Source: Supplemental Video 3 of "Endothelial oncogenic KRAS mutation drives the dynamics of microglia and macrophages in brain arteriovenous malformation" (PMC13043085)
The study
The authors model sporadic brain arteriovenous malformation (bAVM, tangled malformed brain vessels that can bleed) in mice by injecting a viral vector, AAV-BR1, that expresses mutant human KRAS(G12V) in brain endothelial cells. They study microglia and macrophages around these vessels.

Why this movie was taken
It is intravital time-lapse imaging of the brain of a living Cx3cr1-gfp;Ccr2-rfp dual-reporter mouse given AAV-BR1-KRAS(G12V). A glass cranial window was implanted 1 week after the injection and imaging was done 4 weeks later. Blue: injected wheat germ agglutinin (WGA-CF405), labelling blood vessels. Green: Cx3cr1-GFP, used to mark microglia. Red: Ccr2-RFP, used to mark blood-derived monocytes/macrophages. Single panel, a cropped region of malformed vessels, 114.35 x 114.35 µm (about 0.5 µm per pixel). The related still images are maximum projections of 33 µm stacks. 108 frames; the frame interval is not stated and no clock is visible in the frames supplied.

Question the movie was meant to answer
How do Ccr2-RFP cells behave over time, and where are they relative to the labelled vessels and the surrounding tissue?

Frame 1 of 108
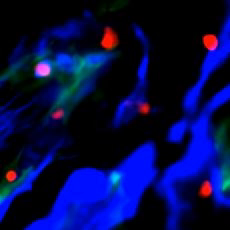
This is a vessel bed in which AAV-BR1 has delivered KRAS(G12V) to the endothelium. In other work, this constantly active Ras drives MEK–ERK signalling, loosening junctions and enlarging vessels. Healthy brain endothelium keeps most leukocytes in the blood, while resident microglia survey the tissue. Inflamed endothelium displays adhesion molecules and CCL2, which draws CCR2-bearing monocytes to roll, arrest and cross the wall. The movie asks whether Ccr2-RFP cells here flow past, crawl along vessels or move through tissue.

The bed already looks abnormal: WGA outlines broad, irregular channels over 20 µm wide beside segments only about 5 µm across. Seven Ccr2-RFP cells are present, mostly compact and 5–8 µm wide, as expected of monocytes. Several lie against or just outside labelled vessels, suggesting they have already left the blood, though a projection cannot prove it. One teardrop-shaped cell stands clear of strong vessel label and may be polarised for crawling. Another overlaps WGA, so it could be in or on a vessel, or have bound the lectin itself. Cx3cr1-GFP forms elongated bands beside vessels rather than clear ramified microglia, so these may be vessel-associated macrophages. Cranial window surgery could also have contributed to recruitment. Motility cannot be judged yet.

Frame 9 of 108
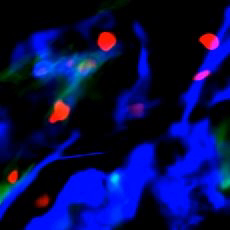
The Ccr2-RFP cells split into two behaviours. Most hold their station beside vessels: the cell at the lower end of the central Cx3cr1-GFP band and those by the upper-right and lower-left vessels stay within a few micrometres, yet look round, elongated or lobed from one frame to the next. Blood flow would sweep free cells away, so these are probably adherent or perivascular. Actin-driven protrusions could change their outline, but no shape carries over smoothly, so incomplete capture of a small cell could too.

A briefer population visits several places. RFP marks the narrow upper-right vessel at frame 5, vanishes, and is there at frame 9 as an elongated cell about 9 µm long, fitting monocytes that pause or crawl inside the lumen, though their routes are not captured. Another body about 7 µm across appears at frame 9 in the unlabelled gap between the lower-left vessel and the large channel. The lower-right cell disappears, returns once near its site at frame 5, and is lost again.

Cells dim while the Cx3cr1-GFP beside them stays bright, so the whole field is not leaving focus, yet one dim frame is still not proof of departure. The RFP and GFP overlap in the central band could be a maturing monocyte or simply stacked cells.

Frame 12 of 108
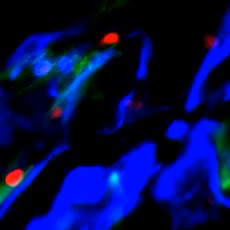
The Ccr2-RFP cells keep the two behaviours apart. The elongated cell on the narrow upper-right vessel is gone by the next frame. Its perivascular neighbour dims then too, but when that neighbour brightens again only a faint RFP trace remains on the vessel. Departure is therefore likelier than defocus, fitting brief luminal arrest before blood flow carries the cell on, though its exit was not captured.

The resident cells stay put. The one at the lower end of the Cx3cr1-GFP band changes outline without advancing, as a cell probing from an anchored site would. Its final dimming is not clearly shrinkage or departure: the GFP band touching it keeps its brightness, so the whole field has not left focus, but a small change in the cell's own depth would look the same.

Beside the band, a round WGA-labelled profile about 10 µm wide briefly holds a small RFP body: perhaps a monocyte in a vessel seen end-on, or a lectin-loaded phagocyte. The band's GFP persists as its RFP overlap fades, favouring stacked cells over a maturing monocyte.

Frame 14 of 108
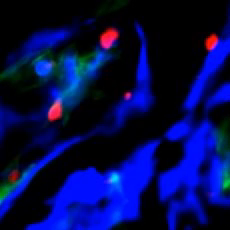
The vessel-associated Ccr2-RFP cells remain anchored. The cell at the lower end of the Cx3cr1-GFP band returns at full brightness in the same place, so its earlier dimming was temporary, neither shrinkage nor death. It changes from round to a teardrop pointing along the band, without net travel. Beside the upper-right vessel, another cell briefly presses one lobe over the WGA label while trailing a tail into the tissue, then rounds up again. This is probably protrusive probing of the vessel wall; no crossing is seen. With that cell bright, the vessel shows no second RFP body, strengthening the case that the transient cell left.

At the fine central vessel, a faint RFP signal becomes two-lobed, then a single small spot within about 5 µm. This could be one flexible cell or two, as the vessel's own outline also changes between frames. The weak RFP in the round WGA profile persists, now at its rim, arguing against a freely flowing monocyte and fitting an adherent cell or lectin-loaded phagocyte.

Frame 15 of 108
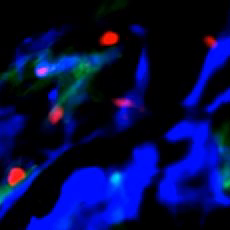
The Ccr2-RFP cell at the fine central vessel has stretched out: a compact spot about 4 µm across becomes a streak about 10 µm long, with a fainter trace beyond its end, still within a few micrometres of its old place. A monocyte crawling along or squeezing against the wall would elongate like this, probably by actin-driven extension, but a shift in depth exposing more of the cell, or a second cell arriving, could look similar.

RFP also returns strongly inside the round WGA profile, which now joins a longer WGA-labelled segment. This favours a bending vessel holding an adherent monocyte over the lectin-loaded phagocyte suggested earlier, without excluding it.

The anchored cells hold their sites. The upper-right one narrows and tilts until its tip overlaps the WGA label, renewed wall contact without visible crossing. The lower-left cell brightens in place while the Cx3cr1-GFP around it is unchanged, so the cell itself has probably changed depth or been captured more fully, rather than the whole field refocusing or a new cell arriving.

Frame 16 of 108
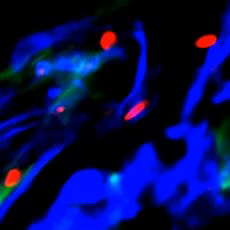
The Ccr2-RFP signal at the fine central vessel is now a bright spindle about 14 µm long and 4 µm wide, tilted roughly 45° from the previous streak and centred about 7 µm away. Faint WGA label flanks it along the vessel's curved lower end, as if a monocyte were squeezed into a narrow lumen, though a cell crawling along the outer wall could look similar. The spindle covers the spot where a faint RFP trace lay beyond the streak. One cell may therefore have pulled its body forward, or a second cell may have arrived or come into view as the first left; one step cannot separate these.

The upper-right cell broadens to about 10 µm, with one end still touching the vessel, so it keeps contact without visible crossing. The upper and lower-left cells only change shape or orientation in place. RFP dims in the round WGA profile and at the band's lower end while the Cx3cr1-GFP band beside both keeps its brightness. The dimming is therefore local to those cells, from a change of depth, incomplete capture or departure, which one frame cannot separate.

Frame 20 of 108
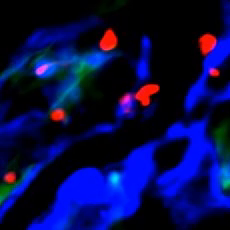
The fine central vessel now has two Ccr2-RFP bodies beside each other, favouring two cells over one crawling forward. The spindle vanishes for a frame, then RFP returns as one part overlapping WGA and a larger part just outside it. The larger part dims, then appears as a bright, lobed cell about 12 µm across, roughly 8 µm farther along and clear of strong label, on the side away from the Cx3cr1-GFP band. Such lobes fit a monocyte extending actin-driven protrusions in perivascular tissue. A single cell straddling the wall remains possible, but no crossing is captured.

Elsewhere, RFP appears for one frame on the vessel beside the Cx3cr1-GFP band. As it disappears, RFP brightens in the round WGA profile, with a faint streak leading toward that site; a monocyte may have moved along the lumen.

The narrow upper-right vessel receives further brief visits: a faint RFP signal lies on it at frame 17, and a compact body about 6 µm across straddles its opposite edge at frame 20, some 6 µm from the earlier elongated cell. Repeated short contacts fit this better than one cell lingering out of view. The anchored cells reshape in place.

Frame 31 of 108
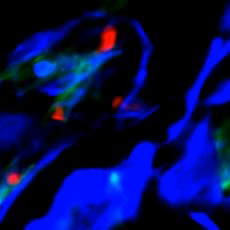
One Ccr2-RFP cell leaves its vessel-side post. The upper-right cell creeps about 5 µm along its vessel between frames 22 and 29, its overlap with WGA settling near one half. At frame 30 a cell of the same size sits a further 9 µm along the wall, and by frame 31 none is left. Crawling along the wall that quickens before departure is probable; whether it entered the lumen, the tissue or another depth is not captured. A larger round cell, about 10 µm across, touches the lower part of the right-hand vessel at frame 27 only. The upper-right cell is still in place then, so this is a different monocyte, perhaps briefly arrested.

At the fine central vessel, the bright lobed cell is gone by the next frame, and RFP begins to show on the other wall, facing the Cx3cr1-GFP band. Bright bodies straddle that wall at frames 23, 25 and 28 with weak signal between, ending as a spot outside it and a faint streak across the vessel. A monocyte crossing or rounding the wall could do this, as could two alternating cells.

RFP comes and goes inside the round WGA profile, favouring intermittent passage. The upper cell stretches toward the band, and the lower-end and lower-left cells hold their sites.

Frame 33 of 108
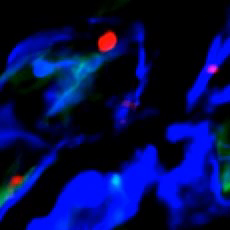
The Ccr2-RFP cells keep to their vessel-side sites, with one brief appearance on a vessel wall. A compact RFP body about 5 µm across now overlaps the edge of the upper-right vessel's WGA label, where none was seen in the previous two frames. It could be a newly arrested monocyte or the cell recently lost there coming back into view, and its route was not captured.

At the fine central vessel, one RFP body sits just outside the wall facing the Cx3cr1-GFP band while another overlaps WGA, strengthening the case for two cells. Both then fade to weak traces, so no crossing can be inferred.

The upper cell dims to a narrow streak, then returns in place as an oval about 10 µm long. The lower-end cell rounds up, then vanishes as the upper one brightens. The Cx3cr1-GFP bands shift together by under 1 µm in that last frame, so small tissue movement may contribute, though the GFP beside the lost cell stays bright. A small Cx3cr1-GFP spot stays over the large vessel, probably an adherent cell or a macrophage on its wall.

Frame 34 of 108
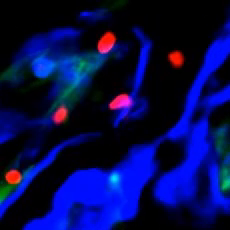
The Ccr2-RFP cells remain mainly a resident, vessel-side group. The cell at the lower end of the Cx3cr1-GFP band returns at its old site, so its one-frame loss was temporary and a retained cell is likelier than departure. The lower-left cell rounds up in place and the upper one barely changes. The GFP bands settle back from a shift of under 1 µm, so tissue movement may have contributed. Fine-vessel outlines change too, and the upper-right vessel now appears to run on toward the large channel; a change in sampled depth explains this better than remodelling within one frame.

At the fine central vessel, the weak traces give way to a bright body about 11 µm long, one end overlapping WGA and the other in the tissue facing the Cx3cr1-GFP band. This fits a monocyte gripping or straddling the wall, but its direction of travel is unknown.

A compact RFP cell, about 8 µm across, now sits in tissue roughly 10 µm from the nearest labelled vessels, while the spot on the upper-right vessel is gone. It lies about 19 µm from that spot and 13 µm from where the departing upper-right cell was last seen four frames ago. It could be either cell moving into tissue, or a third at another depth, since no intermediate is seen.

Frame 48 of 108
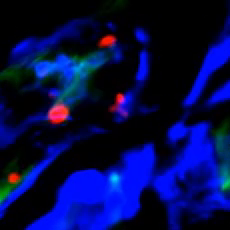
Ccr2-RFP cells now occupy the tissue-facing side of the fine central vessel persistently. Across these frames RFP covers about 80 µm² there, roughly twice the earlier area, and its bulk lies on the wall facing the Cx3cr1-GFP band while the mean WGA signal is unchanged. The signal becomes lobed, gives way to two parallel spindles, merges into one rounded body half overlapping WGA, then breaks into slender lobes. Monocyte material has accumulated outside the wall, as a cell emerging from the vessel or a recruited neighbour would produce; no single cell is followed through the wall.

The isolated tissue cell is gone by the next frame and does not return, so it probably moved off, though a lasting change of depth is possible. The upper cell vanishes and returns, while the lower-end cell almost disappears, stretches along the Cx3cr1-GFP band and rounds to about 10 µm, both without net travel.

RFP recurs inside the round WGA profile, once enclosed by a WGA ring, as a cell inside a vessel seen end-on would look. At frame 47 a second body lies beside it in the adjoining segment, so more than one monocyte can occupy this vessel. Repeated passage or a lectin-coated phagocyte remains possible.

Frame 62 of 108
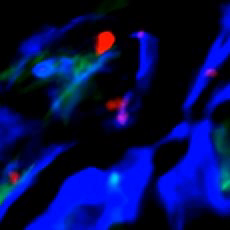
The Ccr2-RFP cells keep their vessel-side sites while others touch two vessel walls. The upper cell stretches from a compact oval to about 15 µm long, its tip reaching a fainter RFP body on the Cx3cr1-GFP band's vessel, then rounds up. That faint body reappears in the same spot, separate from the cell, so it is probably a second monocyte there rather than only a protrusion.

At the fine vessel, slender lobes give way to one rounded body pressed against the WGA on the side facing the band, then near-absence for two frames, then two plump bodies on either side of the label, the strongest evidence yet for two cells sharing this niche. The lower-end cell also dims at frame 58 and is lost at the end, but the Cx3cr1-GFP beside it stays bright and these cells do not usually fade together, so a shared focal shift is not established. No crossing is seen.

RFP fills the round WGA profile repeatedly with weak or absent signal between, fitting repeated arrest or passage. RFP spots overlap the narrow upper-right vessel and the top of the fine vessel, where monocytes have paused before; their arrival was not captured.

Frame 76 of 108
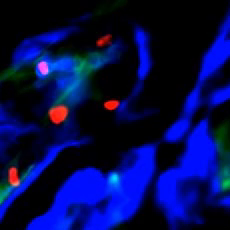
The anchored Ccr2-RFP cells keep their sites, while others touch vessels only briefly. The lower-end cell returns in its old position, so its loss was temporary. The upper cell tips down to the band's vessel, pulls back, then dims in place.

At the fine vessel, the bulk of the RFP stays outside the wall facing the Cx3cr1-GFP band. It spreads to about 14 µm across the WGA label, with signal on both sides, retracts, spreads again, and ends as one compact body outside the wall. This reversible reach suggests a monocyte wrapping or probing the vessel, with its main mass already on the tissue side, though two overlapping cells remain possible.

RFP in the round WGA profile flickers weakly, becomes a bright body at frames 73 and 74, almost empties at 75, and is bright within a WGA ring again at 76. That alternation fits repeated occupancy of a lumen or a cell shifting in depth better than one steadily arrested monocyte. Brief RFP spots on the band's adjoining vessel suggest passing cells, but their routes are unresolved. The spots on the narrow upper-right and fine vessels vanish early; only the latter briefly recurs, consistent with short-lived contacts.

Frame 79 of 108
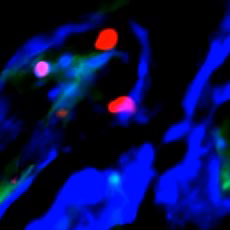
The Ccr2-RFP cells keep their vessel-side sites, while separate RFP bodies appear on vessels too briefly to be residents. One, about 8 µm long, overlaps the right-hand vessel for a single frame, after a faint trace roughly 11 µm away; another marks the band's vessel for one frame. Both fit monocytes pausing or crawling in or on the wall, but their routes are not captured.

At the fine vessel, a small body outside the wall with faint fragments across the WGA gives way to one lobed signal about 13 µm long, half over label. This renews the reversible reach seen before, or brings two cells together in projection; crossing is not shown.

RFP vanishes from the round WGA profile for one frame while the profile stays bright, then returns. That weakens steady arrest, favouring repeated occupancy unless the cell lies at another depth.

The upper cell regains its bulk and contacts the band's vessel as the lower-end and lower-left cells fade in place. Cx3cr1-GFP beside both fading cells keeps its brightness, so the fading is local, from their own depth or incomplete capture, rather than a loss of focus across the field.

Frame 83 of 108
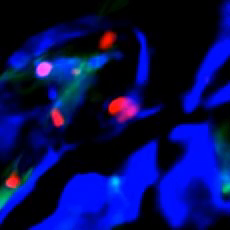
The Ccr2-RFP population again pairs resident vessel-side cells with a very brief visitor. A bean-shaped cell about 13 µm long lies along the upper-right vessel for one frame, mostly outside the WGA label with one edge overlapping it, and is gone in the next. Its flattened shape fits a monocyte crawling along or pressed to the wall, but neither arrival nor exit is captured, and only tiny RFP specks mark that vessel before and after.

The round WGA profile empties for two frames, leaving a ring with a paler centre, then holds a small off-centre RFP body and finally a full one. This looks like a lumen cut across, and favours repeated occupancy or a cell shifting in depth over a permanently loaded phagocyte.

At the fine vessel, a body outside the wall extends a thin strand along the WGA, then is joined by a dimmer RFP body overlapping it, supporting two cells, though a lobe remains possible. No crossing is seen.

The lower-end and lower-left cells return in place as the upper cell dims. The Cx3cr1-GFP structures shift together by about 1 µm here and the spot over the large vessel dims, so a real tissue movement may contribute to these brightness changes.

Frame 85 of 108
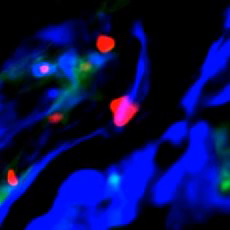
The Ccr2-RFP cells at the fine central vessel now seem to clasp its wall. Two overlapping bodies merge into one signal, which becomes a lobed mass about 14 µm across, with a WGA-labelled strip running through its middle and RFP on both sides. This fits a monocyte wrapping the vessel or two cells flanking it; a projection cannot show whether any part lies in the lumen, and no crossing is seen.

The round WGA profile loses its RFP for one frame while staying filled with label, then regains a small central body about 4 µm wide, enclosed by WGA. This again favours repeated luminal occupancy or a cell shifting in depth over a permanently loaded phagocyte.

A faint RFP spot on the Cx3cr1-GFP band shifts about 4 µm, then moves less; slow crawling is possible, but the GFP structures are settling back from a shift of about 1 µm. The upper cell rounds up to about 9 µm. The lower-end cell pivots and dims in place while the band beside it stays bright, so its own depth or incomplete capture is the likelier cause.

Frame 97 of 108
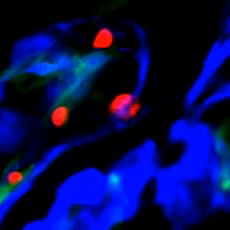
The Ccr2-RFP cells remain mostly anchored vessel-side residents, with brief luminal-looking visitors. A thin RFP spindle about 11 µm long lies along the upper-right vessel, within its WGA label, in one sampled frame only. This fits a monocyte stretched by flow or crawling in a narrow lumen, though its route is not captured.

The lower-left cell briefly extends a tail about 6 µm across the neighbouring WGA label, then rounds up at its old site, probably probing the wall rather than crossing it.

At the fine vessel, the clasping mass shrinks to a streak, broadens, narrows to a spindle, then again flanks a WGA strip as one large and one small RFP body. Such reversibility argues against steady one-way transmigration, but one wrapping cell and two neighbours remain indistinguishable.

RFP in the round WGA profile comes and goes, again favouring repeated occupancy or depth shifts. The faint spot on the Cx3cr1-GFP band fades without advancing, weakening my crawling suggestion. The upper and lower-end cells hold their sites.

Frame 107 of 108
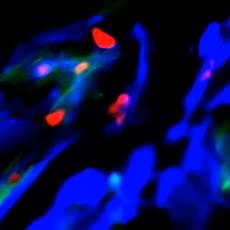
The Ccr2-RFP cells end as they began, with anchored vessel-side residents and brief visitors on vessel walls. A body about 8 µm long lies within the WGA of the narrow upper-right vessel at frame 101, is gone in the next frame, and smaller spots recur there later, fitting monocytes that pause or crawl in the lumen. On the vessel beside the Cx3cr1-GFP band, RFP returns inside the round WGA profile, and a second body appears next to it. After a frame with neither visible, a compact 7 µm oval lies about 6 µm farther along. This fits a monocyte crawling in or on the wall, though two separate cells are possible. Its overlap with GFP probably reflects stacking with the band, because GFP there rises no more than spill-over from bright RFP would give.

At the fine vessel, the clasping signal becomes a rod reaching from tissue to wall, nearly vanishes, then returns as two bodies and finally three connected lobes. This favours two closely packed, probing cells, with no crossing shown. The upper and lower-end cells reshape in place; the lower-left cell disappears, returns and dims at its site while the Cx3cr1-GFP around it persists, so it probably stayed.

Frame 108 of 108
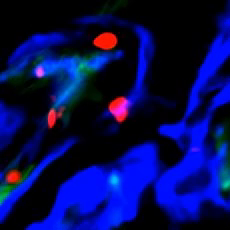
The Ccr2-RFP cells finish with the same division: residents hold their sites beside vessels, while signals on the vessels come and go. At the fine vessel, three lobes draw together into one compact mass about 12 µm long, overlapping WGA at its centre and bulging toward the Cx3cr1-GFP band. This could be one cell retracting its protrusions or two cells stacked in projection, and no crossing is shown.

The RFP oval on the Cx3cr1-GFP band is gone while the GFP beneath it persists, supporting stacking over maturation and a brief visit over stable residence. RFP stays at the former round WGA profile, now the end of a longer labelled segment, which again favours a bending vessel holding a monocyte. The upper-right vessel loses its spots.

The lower-end cell thins to a spindle with fragments beside it as the lower-left cell brightens in place. The GFP bands neither move nor fade, so incomplete capture or a local change of depth is likelier than refocusing across the field, and the fragments are not evidence of death. Across the movie, vessel-side retention is the best-supported behaviour. At the fine vessel, RFP has moved to the tissue-facing side since the early frames, the best candidate for extravasation, although no single cell is seen passing through the wall.

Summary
In this KRAS(G12V) vessel bed, Ccr2-RFP cells behave as residents and visitors. In other work, KRAS(G12V) raised the monocyte attractant MCP-1 (CCL2) and lowered junction proteins in cultured endothelium (PMC12913046). This movie shows neither pathway directly. The frame interval is unknown, so times are frame numbers.

Three cells beside vessels (upper, lower-left and lower-end) hold their sites within about 1 µm from frame 1 to 108. They disappear for single frames or pairs and return. Neighbouring Cx3cr1-GFP usually stays bright and the cells fade independently, so field-wide focus does not explain this; local depth changes or incomplete capture may. Their outlines share little from frame to frame, so true probing is uncertain. The upper-right cell crawled along its vessel and was gone for good from frame 31. The lower-right cell recurred once (5).

At the fine vessel, RFP lies mostly over WGA early on, reaches the wall facing the Cx3cr1-GFP band at frames 23–33, and dominates there from 34. Its area roughly doubles, while WGA is unchanged. Brief visitors mark other vessels (5, 9, 27, 33, 78, 82, 91, 101, 107). RFP appears in the round WGA profile in about half the frames.

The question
The movie answers this partly. Ccr2-RFP cells lie mainly beside or overlapping WGA-labelled vessels. Several stay (1, 34, 83, 108), while others appear for one or a few frames, fitting brief arrest or crawling (27, 82, 91). A few brief bodies stood clear of label (9, 34), the latter about 10 µm from the nearest vessels. RFP ringed by WGA suggests cells inside a lumen (46, 76, 85). The movie's legend describes infiltration from lumen to parenchyma; the fine-vessel shift is the best candidate, but no single cell is followed through the wall. Projection, flicker and the unknown interval prevent firm inside–outside assignments, speeds or tracks. With no control vessels, the movie cannot attribute this behaviour to KRAS(G12V).

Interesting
1. RFP at the fine vessel changes sides: its brightest point moves about 8 µm between frames 1–19 and 34–108, and overlap with WGA falls from about three quarters to under 60%. One cell could have crossed or rounded the wall, or a second could have joined it. Confidence is high for the shift, low for the cause. Photoconverting single cells and imaging full z-stacks quickly would test it.

2. RFP repeatedly fills and leaves one round WGA profile (1, 21, 47, 74, 83, 108), often from one frame to the next, and once with a second body alongside (47). This may be a site of repeated monocyte passage or arrest, perhaps from slow flow or local adhesion molecules. Confidence is moderate for recurrence, low for arrest. Tracer-based flow imaging, ICAM-1/VCAM-1 staining and integrin blockade would test it.

3. The three longest-staying cells lie near Cx3cr1-GFP bands but show little GFP themselves. Macrophages there might provide a retention niche, or the cells may be Ly6C-high monocytes or CCR2-bearing lymphocytes. Confidence is low, as cells are few and the fine-vessel signal persists without a band. CD206, Ly6C and CD3 staining, then selective macrophage depletion, would test it.

